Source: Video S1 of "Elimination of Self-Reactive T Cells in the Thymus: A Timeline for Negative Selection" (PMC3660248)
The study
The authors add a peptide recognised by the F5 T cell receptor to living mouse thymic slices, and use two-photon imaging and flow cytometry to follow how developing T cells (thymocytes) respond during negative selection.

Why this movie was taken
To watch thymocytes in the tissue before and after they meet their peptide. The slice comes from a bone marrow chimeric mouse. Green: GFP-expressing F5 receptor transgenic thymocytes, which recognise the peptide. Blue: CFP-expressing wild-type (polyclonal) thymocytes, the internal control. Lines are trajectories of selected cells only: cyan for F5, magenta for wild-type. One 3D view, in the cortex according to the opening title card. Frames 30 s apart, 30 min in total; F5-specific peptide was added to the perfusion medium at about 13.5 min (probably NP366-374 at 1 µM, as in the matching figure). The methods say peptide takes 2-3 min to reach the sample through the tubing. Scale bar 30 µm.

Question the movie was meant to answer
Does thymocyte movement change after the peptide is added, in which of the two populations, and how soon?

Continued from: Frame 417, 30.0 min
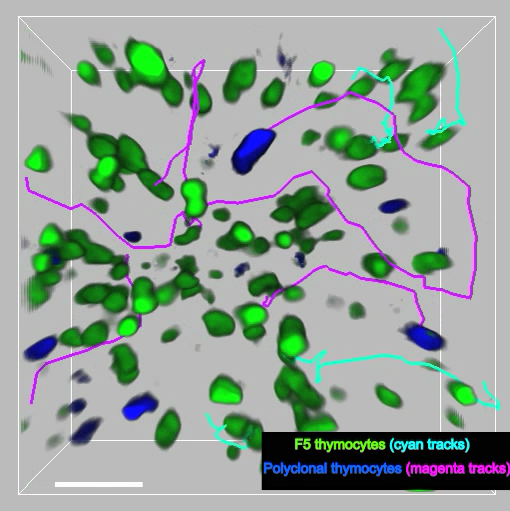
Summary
Thymocytes crawl through the thymic cortex testing their receptors against peptide-MHC on neighbouring cells. Weak contacts release them; from other work, strong recognition raises calcium and stops them. Before peptide (cells visible from 4.3 min, addition captioned from 16.0 min on the label clock), F5 and wild-type thymocytes both crawled in bursts, and members of both paused. Wild-type runs reached about 20 µm per minute, and F5 runs 13–16 µm.

F5 movement stayed near baseline until 16.9 min, then dropped abruptly across the whole field within one 30 s step. The share of F5 cells shifting less than 3 µm per step rose from roughly 55% to about 90% and stayed near that level to 30.0 min. Held cells still changed shape, probably tethered to presenting cells. Wild-type thymocytes kept crawling; one covered more than 50 µm between 25.5 and 29.0 min. Arrest was incomplete, since some F5 cells shifted and clusters rearranged. No death was evident, but later stages of negative selection lie beyond this recording.

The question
Yes for this recording: movement changes in F5 thymocytes, and wild-type cells keep travelling, which points to receptor recognition rather than failing tissue. Wild-type displacement eased slightly from its busiest baseline minutes but stayed within its earlier range. The comparison of 14.3–16.9 min with 16.9–19.0 min shows the change best, and the wild-type runner leaving a confined F5 cell (25.5–29.0 min) shows its selectivity.

The stop came about 1–1.5 min after the addition caption, at 14.5–15.0 min of imaging. That is earlier than the stated 2–3 min delivery delay, so the true lag from arrival at the cells to arrest is short but cannot be fixed here. The study's second example, with OT-I thymocytes as the control, also shows F5-selective slowing, but about 5 min after its caption, so the delay varies. Several F5 cells had reached their eventual knots before the stop, and tracks are hand-picked, so the population change is stronger evidence than any one path. Three-dimensional speeds across repeats and without peptide are still needed.

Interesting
1. F5 cells in every part of the field stopped within about 30 s of each other (16.9–17.3 min). Peptide may flood the slice and load H-2Db on many cell types at once, so each thymocyte needs no search for a rare presenting cell. The synchrony is clear, its cause inferred. Adding a fluorescent tracer with the peptide, and lowering the dose, would separate delivery from search time.

2. A wild-type cell stopped, reversed and retraced its route for about 22 µm (16.9–19.0 min). Stromal fibres or epithelial processes may form reusable paths. The reversal is fairly certain, guidance speculative. Labelling stroma and comparing repeat use of routes with random-walk predictions would test this.

3. Some F5 cells still moved late, including one that left the short low knot by 29.0 min while a dimmer F5 cell stayed there, and held cells kept changing shape. F5 cells may differ in maturity, signalling or firmness of adhesion. The movement is fairly certain, its cause unknown. Imaging calcium and F-actin alongside labelled presenting cells, with LFA-1 blockade after arrest, could separate these.

